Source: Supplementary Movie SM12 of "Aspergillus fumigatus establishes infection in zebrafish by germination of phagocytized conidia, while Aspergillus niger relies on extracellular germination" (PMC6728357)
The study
The authors inject conidia (spores) of Aspergillus fumigatus or Aspergillus niger, wild type or mutants lacking the cell wall sugar galactofuranose, into the hindbrain ventricle of zebrafish embryos, and compare how infection develops and how innate immune cells respond.

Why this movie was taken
It belongs to a set comparing wild-type and mutant fungi of both species inside a host without the influence of immune cells. Here wild-type A. fumigatus was injected (about 150 conidia, embryo about 28-30 h post fertilization) into a pu.1 morphant, in which morpholino knockdown blocks development of macrophages and neutrophils. Red is the fluorescent protein made by the fungus (called mCherry in the text, dsRed in the strain table); grey is bright field. Single panel, live confocal time-lapse with a 20x objective. The printed clock runs from 04:00 to 20:00 (hours post infection); 121 frames, so about 8 min apart if evenly spaced. No scale bar is visible in the frames supplied. White arrows are present in the last frame; their meaning is not explained.

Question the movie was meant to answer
Does the fungus change in form or extent in this embryo, and if so when, where and how fast?

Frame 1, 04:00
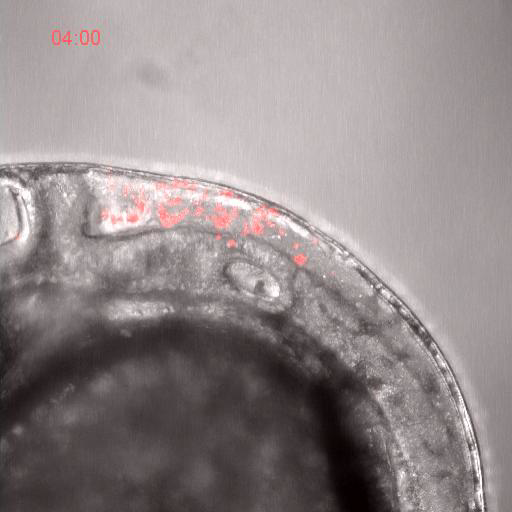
The hindbrain ventricle of this embryo is a fluid-filled brain cavity, covered by a thin roof and floored by neuroepithelium. The otic vesicle, with a dark otolith inside, and the yolk lie ventral to it, and the trunk curves away behind. A. fumigatus conidia are dormant, walled spores. To invade, they must take up water, swell, polarize and extend hyphae, which in culture at 37 °C usually takes several hours and is slower at the cooler temperatures zebrafish tolerate. Normally macrophages engulf conidia, while neutrophils attack mainly germinated forms. The pu.1 knockdown should remove both, so the movie asks what the wild-type fungus does when limited mainly by its own growth programme and the conditions in the host tissue.

At 4 h the fungus is still in a spore-like state: its fluorescent protein marks rounded spots and irregular clumps, with no filament resolved. Most of it lies within the ventricle, between roof and floor, with a few spots at or beyond the floor and toward the hind end, probably scattered by the injection or lying at another depth. The fluorescence shows that these spores are making, or still hold, the reporter protein. The clumps are probably aggregated conidia, but swelling cannot be judged at this resolution. The surrounding brain looks intact.

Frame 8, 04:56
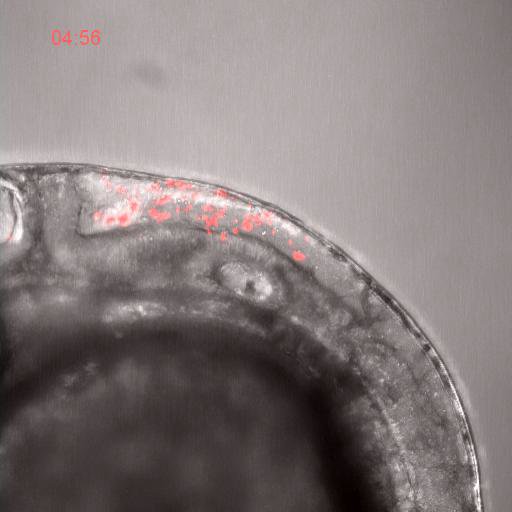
Over this hour the fungus remains in its spore-like phase. Its reporter still marks rounded spots and clumps, with no germ tube or filament, and the labelled area has not expanded. The lack of visible outgrowth fits spores that are still dormant or swelling before they polarize, but these images cannot tell the two apart. Some clumps in the middle of the ventricle now look more broken up. Loose conidia may be settling or shifting in the ventricular fluid, but the embryo and its otic vesicle also move slightly through the focal plane, so this is not evidence of clearance.

The hindmost clump holds its place relative to the brain. With the floor now clearer, it appears to lie just dorsal to it, probably in the tapering rear of the ventricle, so the earlier "beyond the floor" is doubtful for this clump. Dark branched cells behind the ear, probably melanophores, become more distinct through pigmentation, migration or focus. The neuroepithelium shows no obvious damage.

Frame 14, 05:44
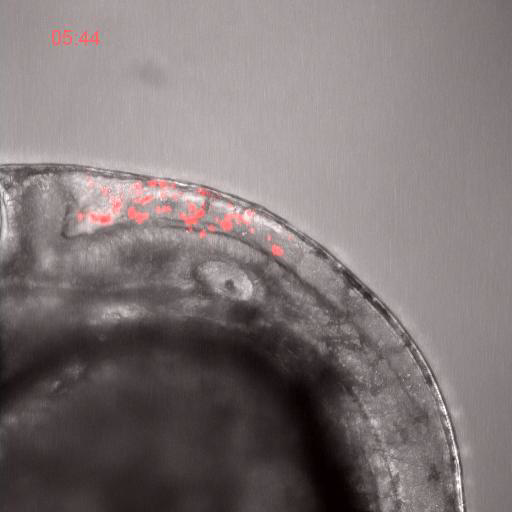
The fungus still shows no clear germination at 5 h 44 min. Its reporter marks the same rounded spots and clumps, and no filament can be resolved. The embryo slides gradually headward in the field and tilts a little, and the ear, ventricle and fungus shift largely together, so this is neither fungal spread nor migration.

Some clumps in the front and middle of the ventricle now look more compact and continuous, which tempers the earlier impression of breaking up. Conidia swelling or sticking together could produce this, as could a change of focus; swelling alone would still precede germ tube growth. The hindmost clump stays beside the ventricular floor, with no visible extension into the neuroepithelium.

Behind the ear and along the trunk, dark branched cells, probably melanophores, change outline and become more distinct. Pigmentation and process remodelling are expected at this age, though focus contributes too, so this is probably normal development rather than a response to infection.

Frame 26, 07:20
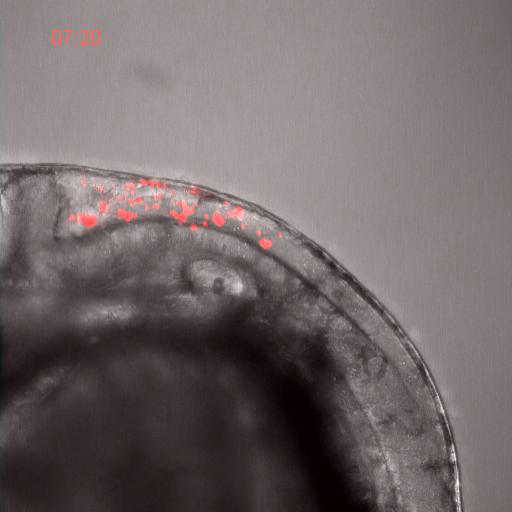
The fungus still has no visible germ tubes at 7 h 20 min, but some of its clumps become more compact. The front clump, low in the ventricle, changes from a flat, uneven patch to a thicker, more rounded mass by about 06:30 and keeps that form to 07:20. A clump toward the rear of the cavity also becomes more compact, while the hindmost one shows no net rounding and ends slightly flat-topped. This supports the earlier hint of compaction only in part, and a slow focus drift may contribute.

Conidia swelling and sticking together is one possible cause: in culture, swelling sheds the hydrophobic rodlet layer and exposes stickier wall sugars, and α-1,3-glucan makes germinating conidia aggregate (PMC3828178). Uptake by a few phagocytes that escaped the knockdown could also gather spores, but no such cell can be identified here.

The clumps largely keep their order along the ventricle as the embryo continues to slide headward, so the infection has not spread. The neuroepithelial floor remains continuous, with no visible invasion.

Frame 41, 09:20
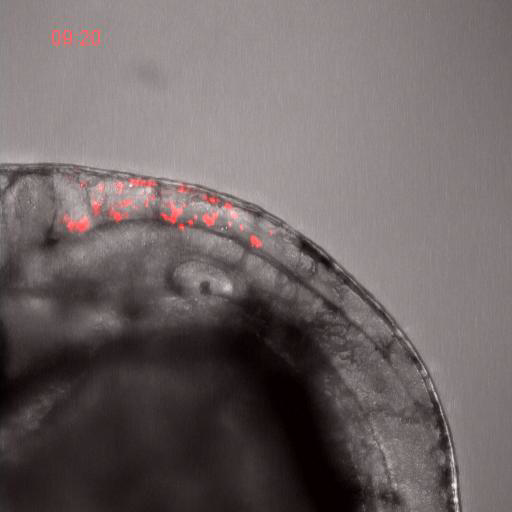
The fungus still shows no resolvable hypha at 9 h 20 min, so about two more hours have passed without visible invasive growth. Its clumps do change shape: the front one goes from nearly round to broad and lobed, and the hindmost one becomes more angular. The rounding noted at 7 h 20 min therefore did not last, which weakens the case for steady compaction by swelling and sticking. Conidia rearranging within loose aggregates, or the embryo's slow tilt exposing another face of each clump, could explain this. Very short germ tubes hidden in the clumps remain possible, but no projection keeps lengthening.

The clumps keep their order along the ventricle, and the neuroepithelial floor stays continuous beneath them. Dark lines now cross the cavity more clearly; they may be processes of melanophores spreading over its walls and roof, or folds coming into focus. Probable melanophores darken over the hind roof and branch more distinctly behind the ear, which fits continuing normal development.

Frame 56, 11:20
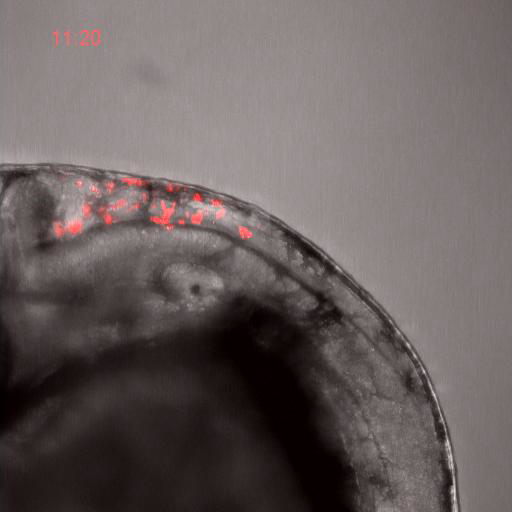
The fungus still has no clear hypha at 11 h 20 min. Its labelled area stays level over these two hours, so there is no net growth to see. The clump in the middle of the ventricle, above the ear, stands out as a Y-like form, with short blunt arms pointing toward the roof and a broader base near the floor. Blunter arms were already there at 09:20; they are distinct by about 09:36 and broadly persist to 11:20. Short germ tubes from several conidia could produce this form, but so could spores gathered along a fold or seen from a new angle as the embryo tilts. The arms are thick and do not clearly lengthen in about two hours, so an aggregate of spores is the more likely reading and germination remains a guess.

The front clump separates into two lobes and the hindmost one becomes notched, again without outgrowth. The fungus keeps its overall extent, moving headward with the ear and brain, and the neuroepithelial floor remains continuous. Pigment darkens over the roof and behind the ear, probably in melanophores, consistent with continued development.

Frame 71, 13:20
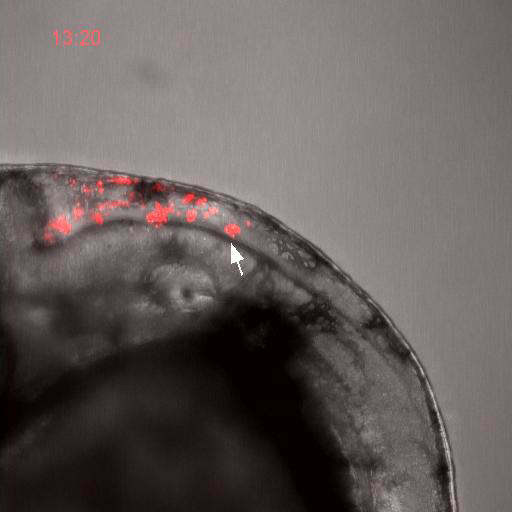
The fungus is probably beginning to germinate at 13 h 20 min, though it has no resolved hypha. After hours at a level extent, its labelled area starts to rise from about 12:30 and is up by about a fifth, and the hindmost clump has grown by roughly a third since 11:20. Swelling conidia and the first germ tubes would both do this. The hindmost clump rounds up beside the ventricular floor and carries a short nub on its floor-facing side, visible from about 12:08. The authors' arrow now points there; they do not explain it, but it may mark the first germ tube. A nub this short could also be a protruding conidium, so only sustained lengthening would settle it.

The middle clump loses its Y-like arms and becomes a compact, knobbly mass by about 13 h. Hyphae do not normally retract, so this weakens the earlier guess of germ tubes there and favours rearranged spores or a new viewing angle. Swelling conidia could add to its bulk. A small spot behind the hindmost clump, which had faded from about 10:50, is visible again from about 12:08, so it is probably a spore or small group passing through focus.

The neuroepithelial floor remains continuous. Dense pigment spreads under the roof above the middle clump, and a dark star-shaped patch emerges above the ear, probably melanophores pigmenting, spreading or coming into focus.

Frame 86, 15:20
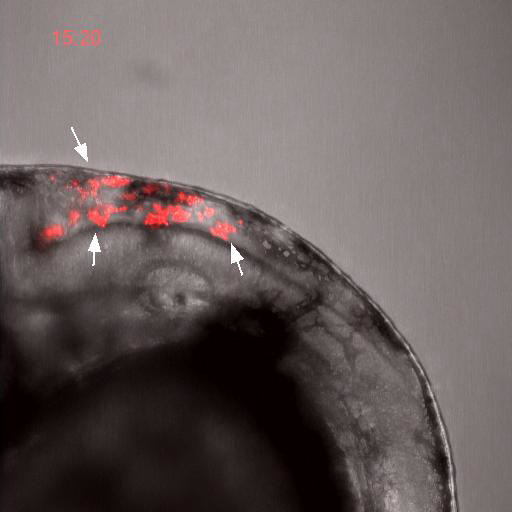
The fungus is now probably germinating in several places, and at different times. The hindmost clump, short-nubbed at 13:20, keeps enlarging: it stretches toward the floor by about 14:00, then broadens into a lobed, irregular mass along it. This sustained growth strengthens the case for germination, with conidia swelling and sending out short germ tubes that thicken the cluster before any filament stands clear.

New authors' arrows mark a floor clump further forward by 14:24, which becomes larger and more angular, and a patch under the roof by 14:56, where spots join into a branched network. The middle clump and its hind neighbour also merge by 15:20. Without phagocytes, such staggered timing probably reflects differences between spores and their local conditions.

The front clump looks smaller, so tilt or focus still alters these outlines, and no single hypha is resolved. The neuroepithelial floor remains continuous, so the growth seems confined to the ventricle and its roof.

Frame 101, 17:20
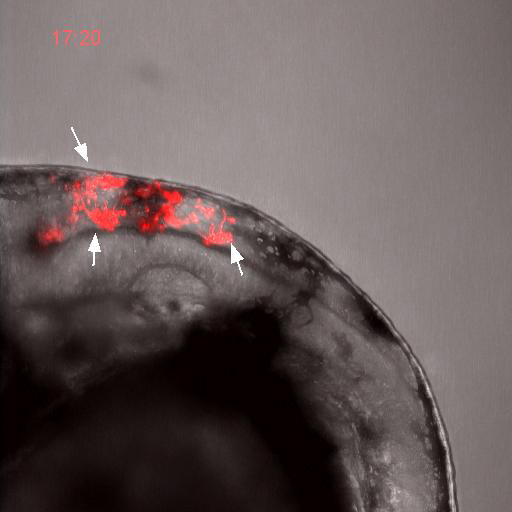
The fungus has now clearly germinated and begun hyphal growth, confirming the suspicion at 15:20. The hindmost clump sends out several thin, finger-like filaments: one short spike stands clear by about 15:44 and lengthens through 16:48, and others join it by about 16:24. Such sustained, polarized extension is what germ tubes and young hyphae do: secretory vesicles deliver membrane and wall-building enzymes to the tip, so each grows there while staying narrow. Rearranged conidia would not produce it.

These filaments extend from the floor toward the roof, into the ventricular fluid, so the floor-facing nub at 13:20 did not predict the main direction of growth. Finer spikes also rise from the marked floor clump further forward by about 17:00, and its network with the roof patch becomes denser. The middle mass forms a nearly continuous column between floor and roof, probably by similar growth, though changing focus may contribute.

The neuroepithelial floor stays continuous, with no resolved hypha crossing it. Growth is therefore filling the cavity before any visible tissue invasion.

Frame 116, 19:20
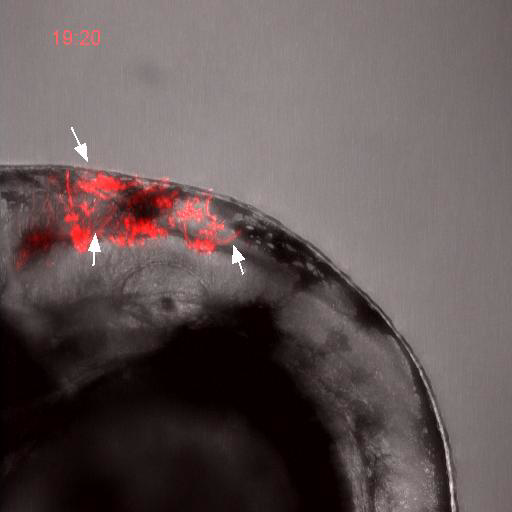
The fungus has moved from scattered germ tubes to a hyphal network that bridges the ventricle and has probably begun to leave it through the roof. Beside the authors' roof arrow, a fine tip reaches the dorsal outline at about 17:36 and stands just beyond it by 18:00. A second site above the middle column follows by about 18:15, and a third toward the rear by about 18:50. Nothing inside the head should lie beyond that outline, so tips crossing the thin roof and skin are the likeliest reading; an opening left by the injection could have eased the way.

Filaments from the hindmost clump and the small spot beside it lengthen and cross, and one reaches the roof by about 18:40. Another heads tailward along the floor, visible from about 18:32 and longer by 19:20. Further forward, a nearly straight hypha rises from a small cluster just above the floor clump and meets the roof by 19:20, with finer filaments fanning out beside it. Labelled area rises faster after about 18:24, probably because more tips are active and established hyphae can supply them; some may be branches, but branch points are not resolved.

The middle column loses signal at its core, probably through pigment overlap or focus rather than fungal death, since signal persists along roof and floor. The blurred front patch extends headward and ventrally from about 18:30, and the forward and hindmost clumps overlap the floor. Hyphae may be entering these tissues, but overlap in depth could look the same. The ear and most of the neuroepithelium keep their form.

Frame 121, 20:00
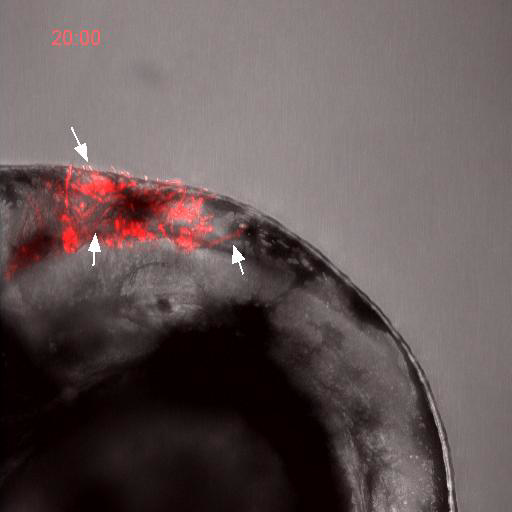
The fungus now crosses the roof at many places. Fine hyphal tips beyond the embryo's dorsal outline, few at 19:20, multiply and lengthen along most of the infected roof by 20:00, so that the signal outside the outline grows about fourfold in 40 min. The straight hypha at the forward end also reaches this edge. Overlap inside the head does not explain these projections well, so the earlier reading of tips penetrating the thin roof and skin grows stronger. Tip extension driven by turgor, perhaps helped by secreted proteases, could do this.

The tailward hypha keeps lengthening even as the embryo slides headward. The blurred front patch continues to spread headward and ventrally by more than that slide, possibly into brain tissue, though depth remains uncertain. Short prongs of the middle mass overlap the floor, so shallow entry there cannot be excluded either. The ear and the neuroepithelium beneath the network keep their form, so local breach precedes visible tissue collapse. In this one embryo, the first clear filament took nearly 16 h to appear, and tips stood beyond the roof about two hours later.

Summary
The hindbrain ventricle gave *A. fumigatus* conidia a fluid-filled space with, if the pu.1 knockdown worked, few or no phagocytes to engulf them or attack hyphae. The fungus then depended mainly on its own programme: conidia swell, polarize and grow at their tips.

From 04:00 to about 12:30 the fungus stayed spore-like, as rounded spots and clumps whose changing outlines showed no sustained outgrowth. Its labelled area then began to rise, and the hindmost clump carried a short nub by 13:20 and kept enlarging. Other clumps followed by 15:20, probably as short germ tubes formed. A distinct filament rose from the hindmost clump by about 15:44, and finer ones from a floor clump further forward by about 17:00. The first fine tip stood beyond the dorsal outline by about 18:00, so the fungus had probably begun to pierce the roof and skin. By 19:20 hyphae bridged floor and roof and one ran tailward; by 20:00 tips projected along most of the infected roof. The ear and most of the neuroepithelium kept their form throughout.

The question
Yes: the fungus changed from clumped spores to a hyphal network. The movie answers this clearly for form and approximate timing, and partly for tissue extent and speed. Frames at 04:00, 07:20 and 11:20 show no resolved hypha; 17:20 shows filaments from the hindmost and forward floor clumps; 18:00 shows a tip just beyond the roof; 20:00 shows a network with many. The transition took roughly 12:30 to 15:44, and the first breach came about two hours later. Labelled area was level until about 12:00 and then rose nearly fourfold by 20:00; this counts overlapping hyphae only once and depends on focus. Without a scale bar I give no growth rate. Entry of the front patch into brain tissue remains uncertain. In the authors' neutrophil recording of *A. fumigatus*, the fungus is still in clusters among neutrophils, with no visible network, at almost 24 h. That fits a role for phagocytes, but single embryos cannot show that missing phagocytes allowed this growth.

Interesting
1. Hyphae crossed the ventricle and reached beyond the roof before any clearly crossed the neuroepithelial floor. In the authors' *A. niger* morphant recording, similar dots at the outline grow into obvious hyphae outside the embryo, which supports the reading of escape. The roof may be a weaker barrier, the injection may have opened it, or oxygen may favour dorsal growth. I am fairly sure of the pattern, unsure of the cause. Three-dimensional imaging with labelled membranes, and embryos held at different oxygen levels, would help separate these.

2. Clumps germinated at different times, the hindmost apparently among the first. Spore variation, clump size or local nutrients could explain this. I am moderately sure, since focus hides early germ tubes. Tracking dispersed and clumped conidia at higher magnification would separate these causes.

3. Pale, rounded bodies appear under the roof behind the hindmost clump from about 10:16, well before any hypha, and stand out more as the pigment around them darkens. They are most likely gaps between melanophores or other developing skin or pigment cells, though swollen or dying host cells remain possible. My confidence is low. Cell-death staining in infected and mock-injected morphants would test this.

